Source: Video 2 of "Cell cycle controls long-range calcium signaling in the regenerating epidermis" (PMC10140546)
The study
The authors use two-photon microscopy to film calcium in the basal stem cell layer of the ear skin of living, anaesthetised, uninjured mice, and ask how calcium signalling is organised across the layer and how it relates to cell state, including cell cycle stage.

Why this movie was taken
The cell cycle reporter used elsewhere in the study did not separate G2 from mitotic cells, so the authors labelled all nuclei and followed divisions while recording calcium. Mice are K14-Cre; R26-CAG-LSL-GCaMP6s; K14-H2B-mCherry, with no treatment. Green is GCaMP6s, expressed in epidermal cells and brighter when cytosolic calcium rises; magenta is H2B-mCherry in the nuclei. The movie is a grid of eight panels (two rows of four), each an example of a basal cell undergoing mitosis; the white arrowheads presumably point to these cells, though the caption does not say so. Frames were taken every 2 s for 30 min, with a printed clock. Playback is 120× real time. Scale bar 10 µm.

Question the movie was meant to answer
What does the calcium signal do in basal cells while they go through mitosis, in otherwise unperturbed skin?

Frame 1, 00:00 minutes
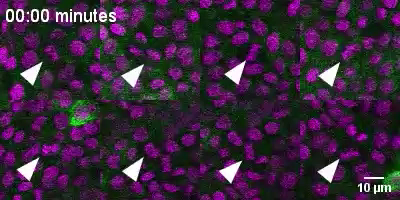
The basal layer of the ear epidermis is a sheet of tightly packed keratinocyte stem cells on the basement membrane. These cells divide to renew the layer and replace neighbours that leave to differentiate. In intravital work on mouse skin, basal cells raise cytosolic calcium for seconds at a time, singly, in clusters or as spreading waves (PMC5919969); IP3-triggered release from the ER and gap-junction transfer are likely routes. In other dividing cells, calcium signals accompany nuclear envelope breakdown, anaphase onset and cytokinesis (PMC7758162). The experiment asks whether basal cells signal, or stay quiet, as they divide in intact skin.

At the start, all eight arrowed cells already look mitotic. In seven, H2B-mCherry shows the chromatin as a short, dense bar about 4 µm thick, consistent with metaphase plates seen edge-on. In the second lower panel it is a broader, notched body of about 5.5 µm, which may be a step further on. Most neighbours have rounded or oval interphase nuclei.

Calcium is low across nearly all of the tissue, and no arrowed cell stands out by GCaMP6s. The exceptions are an unarrowed cell in the first lower panel, whose bright cytoplasm surrounds an intact-looking nucleus, probably in interphase, and another cell at the edge of the last lower panel. The sensor can therefore report elevated calcium here, but one frame cannot show whether the mitotic cells remain quiet.

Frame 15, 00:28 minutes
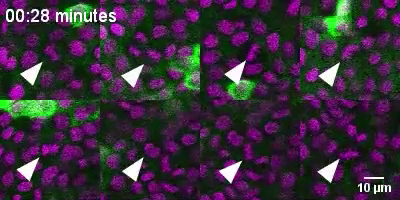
Basal cells around the dividing ones are firing calcium transients, while the arrowed cells stay quiet. In the first lower panel, the cell that began with high calcium loses most of its GCaMP6s signal within about 16 s, presumably as pumps return calcium to the ER and out of the cell. An adjacent group at that panel's edge then lights up within about 4 s, fast enough to suggest release from internal stores.

Some events fill what looks like one cell, as near the arrowed cell in the third upper panel. Others span adjoining cells, possibly through gap-junction coupling or a shared stimulus. The panels are crops of one tissue field filmed together, so events in different panels share a clock, but these first signals lie in separate groups of cells and nothing shows one triggering another.

The compact chromatin in the clearest metaphase cells has not split, so anaphase has not begun there. Their low signal over 28 s fits mitotic quiescence, but most neighbours are quiet too, so this interval cannot establish it.

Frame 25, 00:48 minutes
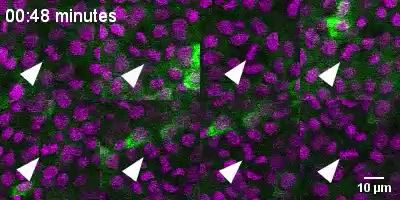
Basal cells around the dividing ones keep turning calcium signals on and off, while the arrowed cells remain quiet. Transient lengths differ. In the first lower panel, the adjoining group holds its signal to 32 s and has largely lost it by 40 s, so its cells shut down nearly together. Edge cells in the second and fourth upper panels stay raised throughout, suggesting prolonged or repeated release.

In the second and third lower panels, a cell near the arrowed ones brightens from about 40 to 48 s, slower than the earlier onset. These two panels are overlapping views of the same cells, offset by about 10 µm, so this is one event shown twice.

The arrowed cells do not follow this nearby signal, but neither do most interphase neighbours, so it does not show mitotic uncoupling. Chromatin in the clearest plates remains together, and the first upper panel's looks two-lobed without anaphase separation. In the second lower panel, the notched chromatin is opening into a ring with a paler centre, the first sign that it may be ahead of the others.

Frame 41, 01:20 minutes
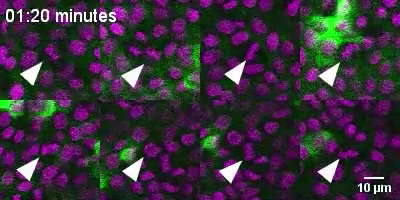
Calcium now spreads among cells beside a dividing cell, yet the dividing cell does not join in. In the fourth upper panel, the signal stays confined near the panel edge until 56 s. By 64 s it has expanded into adjoining cells, including one directly next to the arrowed cell. That neighbour is dimming by 80 s as a narrow extension brightens past the arrowed cell's other side. This stepwise spread fits gap-junction transfer or relayed release, though neither is tested here. The neighbour's GCaMP6s more than doubles while the arrowed cell's stays flat, stronger evidence for mitotic quiescence than before, but other bordering interphase cells also stay dark.

In the last lower panel, a cell near the metaphase plate fires by 72 s and is already fading at 80 s. The second and third lower panels again show one shared transient, here close to the second panel's arrowed cell. That cell seems to be entering anaphase: its H2B-mCherry ring now has two denser sides almost 3 µm apart, and its GCaMP6s stays low. The other arrowed plates have not split. The prolonged signal in the second upper panel is waning.

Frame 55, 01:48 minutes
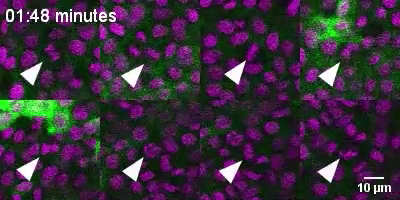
Calcium is being relayed outward through another patch of interphase cells, again without drawing in the mitotic cell nearby. In the first lower panel, two active areas at the panel edge are joined within about 4 s as the gap between them lights up. The patch then holds until at least 96 s. By 104 s it recruits a cell on the arrowed cell's side, whose GCaMP6s signal rings an intact nucleus, and by 108 s another at the opposite end. This lag suggests each cell must reach a threshold before releasing its own stores, perhaps triggered by IP3 or calcium crossing gap junctions. Some cells touching the patch stay dark, so recruitment is selective even among interphase cells, and the arrowed cell's silence here is weak evidence.

Elsewhere signals are ending: the fourth upper panel's cluster shrinks after outlasting the single-cell transients, which are gone by about 96 s. The arrowed cells remain dim. In the second lower panel the chromatin ring keeps widening along one axis, as expected of sister chromatids moving apart early in anaphase; the other arrowed plates are still single bars.

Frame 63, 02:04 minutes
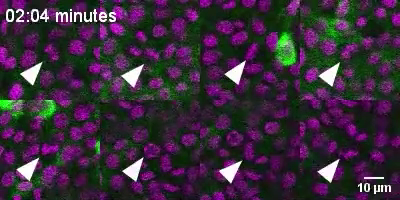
The calcium patch in the first lower panel is breaking up cell by cell, so each keratinocyte seems to end its signal on its own schedule even though the signal spread between neighbours. The two late recruits go quiet first. The cell on the arrowed cell's side is nearly dark by 116 s and the one at the opposite end by 120 s, each after roughly 10 s. Cells that fired earlier remain raised, perhaps because they receive a stronger or more sustained IP3 stimulus, while pumps quickly clear the brief response in the recruits.

From 120 s, a weak rise appears between the arrowed cell and the interphase nucleus beside it. It probably belongs to that neighbour, but the boundary is unclear.

In the third upper panel, one interphase cell near the metaphase plate fires between 116 and 120 s and is brighter at 124 s, without visibly recruiting the cells between it and the plate. The mitotic cell stays dark and its chromatin unsplit, consistent with quiescence, but those intervening cells are equally silent.

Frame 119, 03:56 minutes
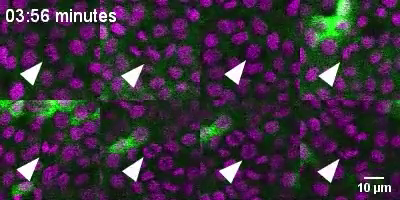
The interphase cells are now firing repeatedly, and the same group relights, so these neighbourhoods seem to hold refillable stores plus a recurrent trigger. In the fourth upper panel, GCaMP6s rises at the panel edge by 02:24, spreads by 02:40, is off at 03:00 and 03:20, restarts at the same edge by 03:36 and spreads again by 03:56. This suggests a recurring initiator and a favoured relay route, perhaps set by gap junctions. In the first lower panel, signal also runs through cells beside the arrowed one at 03:00, then goes out by 03:20.

Three of the mitotic cells are meanwhile separating their sister chromatids. In the second lower panel, the H2B-mCherry ring has resolved into two arcs about 5.5 µm apart. The bar in the third upper panel thickens steadily from about 4 µm at 02:00 to 6.5 µm, and the one in the third lower panel from about 4 to 7 µm, with a paler middle appearing. Steady widening along one axis fits two chromatid sets leaving the plate while still too close to resolve, though tilting could contribute.

None of the three shows a calcium rise as this happens. In the second lower panel the cell beside the dividing one fires strongly at 03:56 while GCaMP6s around the nearer chromatin stays flat, which supports quiescence into anaphase.

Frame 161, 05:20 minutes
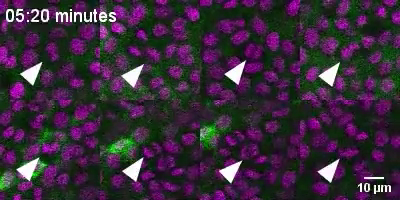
Two interphase neighbours on opposite sides of a mitotic cell now raise calcium, and the mitotic cell still does not clearly join. In the first lower panel, the edge patch collapses by 04:24. A second source appears on the arrowed side by 04:52, and by 05:20 a cell on the far side of the chromatin also brightens. GCaMP6s beside the condensed H2B-mCherry bar changes only slightly, no more than spill from the neighbours could give, although the upper signal lies so close that the cell boundary is uncertain. This is better evidence for quiescence than distant firing, perhaps reflecting weaker junctional coupling or reduced store release during mitosis.

Elsewhere, the fourth upper patch shrinks back toward the panel edge and is gone by about 05:04, so the cells seen starting the relay are also the last to stop. In the overlapping second and third lower panels, the same neighbours dim by 04:24, then refire from about 04:48, supporting refillable stores. They border a cell in anaphase, whose sister chromatids are now nearly 6 µm apart. The third lower panel's sisters are about 5 µm apart, and the third upper panel's chromatin resolves into two bands by 05:00. GCaMP6s stays low around all three, so these cells pass through early anaphase without a sustained calcium rise.

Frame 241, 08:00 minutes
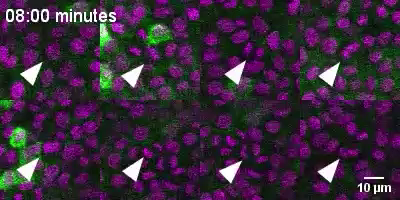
Three mitotic cells are drawing their sister chromatids further apart, and none shows a clear calcium rise as it does. In the third upper panel, the paired H2B-mCherry bands become two parallel bars, with spacing growing from nearly 5 µm at 06:00 to just over 6 µm by 08:00, as expected once cohesin is cut and the spindle pulls sisters apart. The third lower panel's pair goes from 5.5 to 7 µm, and the second lower panel's from 6 to 6.5 µm. The second and third lower dividing cells are close neighbours, so two adjacent stem cells are in anaphase almost together. GCaMP6s stays low around all these chromatids, arguing against a sustained anaphase signal; one shorter than about 4 s could be missed.

The first upper panel's plate starts to broaden between about 06:00 and 08:00, and the first lower panel's begins to thicken near 08:00, probably the first step of separation. In the first lower panel, the immediate interphase neighbour fires by 06:16, and the signal reaches adjoining cells by 06:40 but stops at the dark mitotic cytoplasm. This clear boundary strengthens the case for quiescence. The neighbours largely recover by 07:36, then cells farther out fire by 08:00.

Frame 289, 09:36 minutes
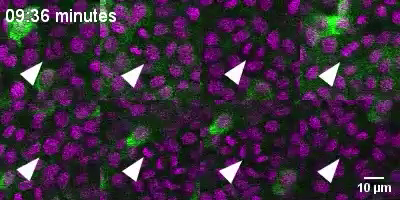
Interphase cells bordering the mitotic ones keep firing and resetting within tens of seconds, while the dividing cells still show no clear rise. In the first lower panel, activity shifts by 08:16 to cells beside the arrowed one, collapses by 08:32, and partly returns at 09:04 as a separate cell on the other side fires; by 09:20 both have nearly gone quiet. In the overlapping second and third lower panels, two adjoining cells next to an arrowed one fire at 08:32, are off by 08:48 and refire by 09:20. By 09:36 the signal is concentrated in one of them, so a repeated relay need not end evenly.

A fourth arrowed cell now separates its sisters. In the first upper panel, the broadened chromatin becomes two H2B-mCherry bands about 4.5 µm apart by 09:00. In the first lower panel, the dense bar widens from 5 to 7 µm by 09:30, and in the second upper panel from 4 to 5 µm, the same broadening that came before the split in the earlier cells. The separated pairs in the third upper and third lower panels stay apart without GCaMP6s rising, extending the quiet period past anaphase onset.

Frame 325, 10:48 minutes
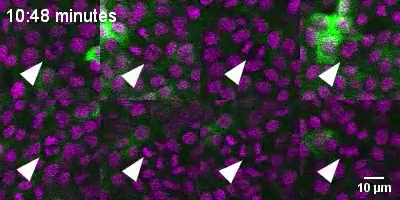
Sister chromatids separate in a fifth arrowed cell, again without a calcium rise. In the first lower panel, the broad H2B-mCherry mass resolves into two bands about 4.5 µm apart by 10:00 and 5 µm by 10:30. Calcium rises in a thin strip along the interphase neighbour on one side around 10:00–10:12, then strongly in the neighbour on the other side at 10:16–10:20, and is gone by about 10:36. The second neighbour brightens more than fourfold, yet GCaMP6s over the dividing chromatin and its dark surrounding cytoplasm does not move, a sharp boundary at the very time the sisters part.

In the fourth upper panel, the edge patch nearly goes out by 10:00, restarts there by 10:12, and by 10:24 recruits the interphase cell bordering the arrowed one, which stays raised through 10:48. This repeats the favoured relay route. The arrowed cell stays dim as its chromatin broadens from a 4 µm bar to a rounder mass of about 6 µm, probably the start of its own sister separation. The relay's failure to enter it supports quiescence, although other bordering cells are also silent. The second upper panel's chromatin is broadening in the same way.

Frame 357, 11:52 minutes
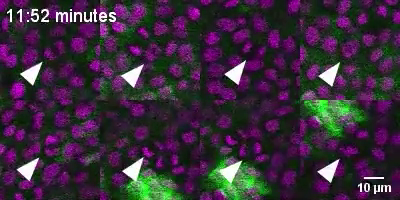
A calcium cascade ignites within about 8 s of interphase cells having been only locally active, yet the dividing cells nearby stay dim. A weak source appears in the third lower panel by 11:28, then becomes a multicellular patch between 11:44 and 11:52. That abrupt recruitment fits a threshold-triggered, regenerative relay, perhaps through gap junctions. The signal reaches close to the paired chromatids without clearly entering their cytoplasm. The last lower panel overlaps this region, so the patch it shows is the same event.

In the fourth upper panel, the relay persists through 11:20, fades by 11:28 and is gone by 11:44, without recruiting the arrowed cell. That cell's H2B-mCherry is now a mottled disc approaching 7 µm across, widened from the earlier bar, so it is probably in early anaphase with its two chromatid sets not yet resolved. The first upper panel's sisters are clearly apart, by about 7 µm, and the second upper panel's resolve into two bands about 5 µm apart by 11:30. With the first lower panel's pair, all remain calcium-low through separation.

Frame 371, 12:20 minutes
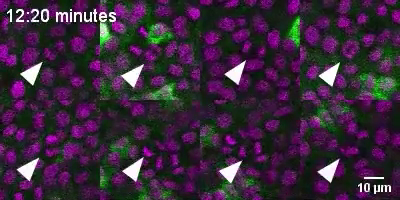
The large calcium cascade is shutting down, and its end is uneven: cells that fired together at 11:52 hold their signal through about 12:00, then fade over roughly 8–16 s as pumps presumably clear the calcium. At 12:08 the remaining GCaMP6s signal in the overlapping third and last lower panels sits on the same flank of the patch. By 12:16–12:20, cells outside the patch in the overlapping second and third panels brighten weakly, perhaps a late relay or an independent trigger. The paired chromatids next to this cascade remain in calcium-low cytoplasm.

A fresh relay starts in the fourth upper panel: one interphase cell fires at 12:00 and its neighbour joins by 12:08–12:16, but the arrowed cell does not. Its chromatin is a disc about 7 µm across with a paler middle, as expected if the two sister sets are drawing apart and about to resolve. In the second upper panel, an interphase cell near the arrowed one fires by 12:20 without recruiting it, although most intervening cells are also silent.

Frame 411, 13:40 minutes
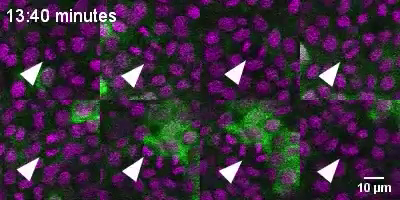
A third large calcium cascade sweeps through interphase cells and, for the first time, overlaps part of a dividing cell's territory. In the overlapping second and third lower panels, two adjoining cells fire by 13:00, peak near 13:12 and fade by 13:28. Cells at the far edge of the third panel are raised by 13:32, and by 13:40 a broad patch has lit on the opposite side of the mitotic cells from that pair, so the pair probably did not seed it.

In the second lower panel, GCaMP6s stays low around the nearer sister mass. But the space between the two sisters, and the fainter outer mass, brightens about fourfold at 13:40. An interphase nucleus lies against that outer mass, so the signal may come from that cell or another overlapping neighbour; alternatively, one forming daughter has responded. This is the one event here that could break mitotic quiescence, well after anaphase onset. The third panel's arrowed cell stays dim. The last lower panel shows only a fringe of the patch.

In the fourth upper panel, the relay fades, restarts by 12:48 and ends by 13:12. The arrowed chromatin resolves into two diagonal bands about 4 µm apart by 12:30 and 5 µm by 13:00, so its sisters have separated, with no calcium rise there.

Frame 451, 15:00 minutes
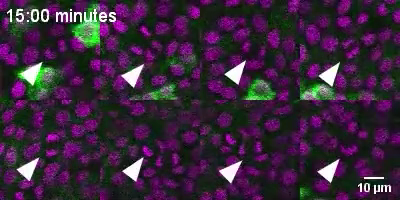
Sister chromatids in the fourth upper panel move further apart, without a clear calcium rise in the dividing cell. Its two H2B-mCherry bands are about 5.5 µm apart and lie parallel through 15:00, one dimmer than the other, probably because the spindle is slightly tilted out of the focal plane. Anaphase is well advanced there, and GCaMP6s stays low.

In the second lower panel, the signal that covered part of the dividing cell's territory at 13:40 is already fading at 13:44 and near baseline by 13:52, about as fast as in the surrounding interphase patch.

Interphase cells meanwhile show both sustained and short signals. In the first upper panel, a cell near the arrowed one brightens by 13:52, adjoining cells join by 14:20, and the group stays raised through 15:00, perhaps through continued IP3 production or calcium entry. The arrowed cell's two compact sister masses, now about 8 µm apart, remain in dim cytoplasm. In the third upper panel, one cell is raised at 14:08, dark at 14:20, bright again at 14:32 and off by 14:48, showing rapid recovery. Most cells in the lower panels have since stayed quiet, so the silence of those mitotic cells adds little evidence now.

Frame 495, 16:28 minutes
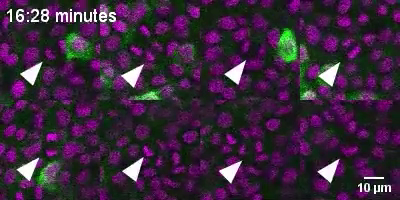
Single interphase cells and small groups now take turns firing, while the arrowed cells stay low in calcium. In the first upper panel, the sustained group near the arrowed cell dims at 15:44 and is off by 16:00, after about two minutes. A different nearby cell fires by 16:16 and stays raised, so the initiating site can move within one neighbourhood. In the third upper panel, a cell on one side of the arrowed cell is raised only around 15:12–15:28, and another fires alone by 16:28.

In the first lower panel, the two chromatin masses remain well apart, fitting late anaphase or telophase. By 16:28 an interphase cell close to the nearer mass fires, but GCaMP6s stays low around both, extending the quiet period later into division.

In the fourth upper panel, the two sister masses stay apart: one is a thick, bright diagonal bar and the other a fainter parallel one, so it is easy to see only the brighter. The spacing grows slowly rather than closing, as expected of late anaphase.

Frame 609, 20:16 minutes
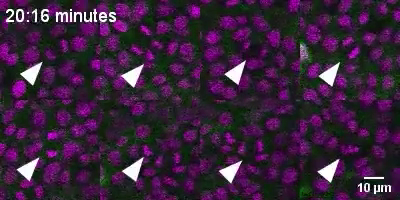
Calcium signalling among the interphase cells falls sharply to isolated, mostly short events. Until about 16:30, several per cent of the visible tissue was raised in a typical minute; from 17:00 it is about 1% or less. This could be a real drop in the drive to the network, but GCaMP6s baseline also declines slowly, so dimming or focus drift may contribute. The groups in the second and fourth upper panels are fading or out by 17:04, and the single cell in the first upper panel follows by 17:44. In the third upper panel an edge cell is raised by 17:44. A cell closer to the arrowed one is strongly raised at 18:24, and both are weak by 19:00, fitting a short relay that does not reach the dividing cell. At 20:16 the edge cell in the fourth upper panel relights.

Sister masses stay compact and apart in seven of the eight arrowed cells, including the fourth upper panel's, now nearly 7 µm apart with one mass dimmer. The last lower panel's plate alone remains a single bar. No arrowed cell shows a clear calcium rise, but with most neighbours equally silent this adds little evidence for quiescence.

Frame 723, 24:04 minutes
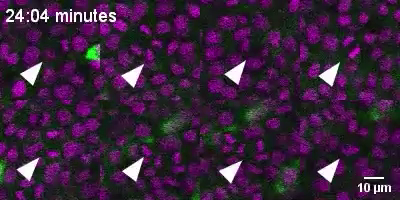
Interphase keratinocytes stay mostly quiet, with scattered single-cell or paired events, so the fall in calcium activity since about 17:00 is lasting rather than a brief lull. Cells at the edge of the third upper panel are raised at 20:56, low at 21:32 and raised again at 22:08, fitting refillable stores. An interphase cell near that panel's arrowed cell fires at 23:28 and is off by 24:04, without visibly recruiting it.

In the first lower panel, an unarrowed cell is also dividing. Its plate broadens into a dark-centred H2B-mCherry ring by about 21:20 and resolves into two bodies by 23:00, the same sequence the arrowed cells followed. The most informative signal comes at 23:08–23:12: an adjoining pair of interphase cells, one directly beside these separating sisters, fires strongly, and GCaMP6s stays low around the sisters.

The arrowed cell's sister masses there remain dense and well apart, so nuclei have not visibly re-expanded. The fourth upper panel's two masses also stay apart. In the first upper panel, the nearer sister fades without enlarging while its partner stays bright, more likely leaving focus than decondensing. No arrowed cell shows a clear calcium rise.

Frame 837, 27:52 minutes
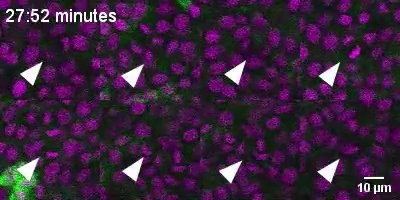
Interphase keratinocytes keep firing in scattered, mostly single-cell events before one neighbourhood ignites as a group, while the arrowed cells still show no clear calcium rise. The most informative signal comes at 26:00 in the overlapping second and third lower panels: a cell directly beside the second panel's nearer sister mass flashes to about four times its resting GCaMP6s and has lost most of it within about 10 s, with almost no change around that chromatin. Other cells close to the arrowed ones in the first and third upper panels also fire alone, so staying unrecruited is common among interphase cells too.

In the first lower panel, a thin strip beside the nearer sister mass brightens weakly at 25:40–25:48. It lies where the bordering interphase cell lit earlier, so it probably belongs to that neighbour. By 27:52 a multicellular patch lights from a panel edge that was dark at 27:12 and weakly raised from 27:20. It stops short of the paired chromatin masses, which remain dense and apart.

The unarrowed cell dividing in that panel also keeps two compact masses, as does the fourth upper cell, whose brighter mass still has a fainter partner about 7 µm away. The last lower panel's plate remains a single bar.

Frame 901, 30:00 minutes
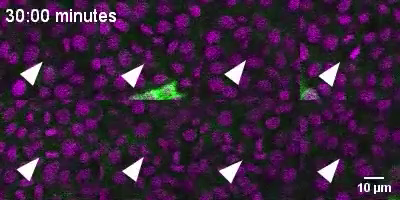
Interphase keratinocytes close out the recording still firing in small neighbourhoods, and no arrowed cell shows a clear calcium rise. The first lower patch largely collapses by 28:16. In the second upper panel, one cell group at an edge is strongly raised at 28:16–28:32 and recovers by 29:20. A different group there keeps a weak GCaMP6s signal from 27:52 to 29:36, then ignites by 30:00, as if low-level release finally crossed a regenerative threshold. It stops short of the arrowed cell, but the cells between are silent too. An edge cell in the fourth upper panel also stays raised from 29:20.

The last lower panel's plate, a single bar until now, broadens from about 4.5 to 6 µm after 28:20 with a paler centre, probably the start of sister separation, though it is dim. The other seven arrowed cells end with paired sister masses, still dense and apart.

Over 30 minutes, the best support for mitotic quiescence is silence beside directly adjacent firing neighbours. Around the division site, seven of eight arrowed cells never show a clear rise, whereas about two thirds of nearby interphase cells do. The exception, second lower panel at 13:40, may be an overlapping neighbour. If quiescence holds, activity in the reporter's pooled G2/M group would come mainly from G2. Rises shorter than 4 s could be missed.

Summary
Basal keratinocytes in resting skin release and clear cytosolic calcium repeatedly, alone or in relays, probably through IP3-driven ER release and gap junctions (neither tested here). Single cells often recover within 10–20 s, as in the third upper panel around 02:04. Multicellular patches ignite within about 12 s (11:52, 13:40), while some groups stay raised for about two minutes (first upper panel, 13:52–15:44). Activity falls sharply after about 17:00 and stays low, with slow dimming of the sensor as a possible contributor.

Meanwhile the arrowed cells divide. Each H2B-mCherry plate, about 4 µm thick, broadens over two to three minutes and then resolves into two sister masses. This happens in the second lower panel by about 01:00, the third lower by 04:00, the third upper by 05:00, the first upper by 09:00, the first lower by 10:00, the second upper by 11:30 and the fourth upper by 12:30. The last lower plate only starts to broaden after 28:20. An unarrowed cell in the first lower panel divides too, near 22:00–23:00. The sister masses remain dense and apart at 30:00. All eight panels are crops of one field filmed together, and the last three lower panels overlap, so they are examples from one recording, not independent animals.

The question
Largely answered for this recording: calcium stays low in basal cells from metaphase, through sister separation, and into late anaphase or telophase. The best evidence is silence beside active neighbours: the first lower panel at 06:40 and at 10:20, as its sisters part; the fourth upper at 01:12 and 10:48; the second lower at 03:56 and 26:00; and the unarrowed division at 23:08. Sampled every 4 s within 4 µm of the division site, seven of eight arrowed cells never show a clear rise, against about two thirds of interphase cells nearby.

The one possible exception is the second lower panel at 13:40. The space between separated sisters, and the outer sister, brightens about fourfold for some 8 s, either in an overlapping neighbour or in one forming daughter. Rises shorter than 4 s, small or local signals such as those proposed at anaphase onset in other cells (PMC7758162), active suppression, and signals at mitotic entry remain unresolved.

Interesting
1. The same cells repeatedly start relays, as at the fourth upper panel's edge (02:24, 03:36, 10:12). The uncropped recording of this field shows no wave arriving there from farther away, so a local initiator with high IP3 sensitivity is plausible. Recurrence is fairly certain; the initiator's identity is not. Single-cell ablation would test it.

2. Patches often stop before mitotic cytoplasm (06:40, 10:20). Mitosis might weaken junctional coupling or ER release, making dividing cells gaps in the network; store-operated calcium entry is reported to be shut off in mitosis (PMC7758162), which could add to this. Confidence is moderate for the silence and low for its cause, because about a third of nearby interphase cells also stay silent. Uncage IP3 inside mitotic cells and measure dye transfer: a response to IP3 with poor dye transfer would implicate coupling.

3. Sister masses stay compact long after separating, about 20 minutes in the first lower panel and 26 in the third lower, suggesting slow chromatin decondensation or a delayed exit. If low calcium lasts as long, silence could be a property of condensed, mitotic-state cells, and the 13:40 event could mark its end in one daughter. Persistence is clear, its cause unknown. Longer z-stacks with nuclear envelope and membrane markers would show when each daughter becomes a separate cell and when signalling returns, with lower laser power controlling for imaging stress.

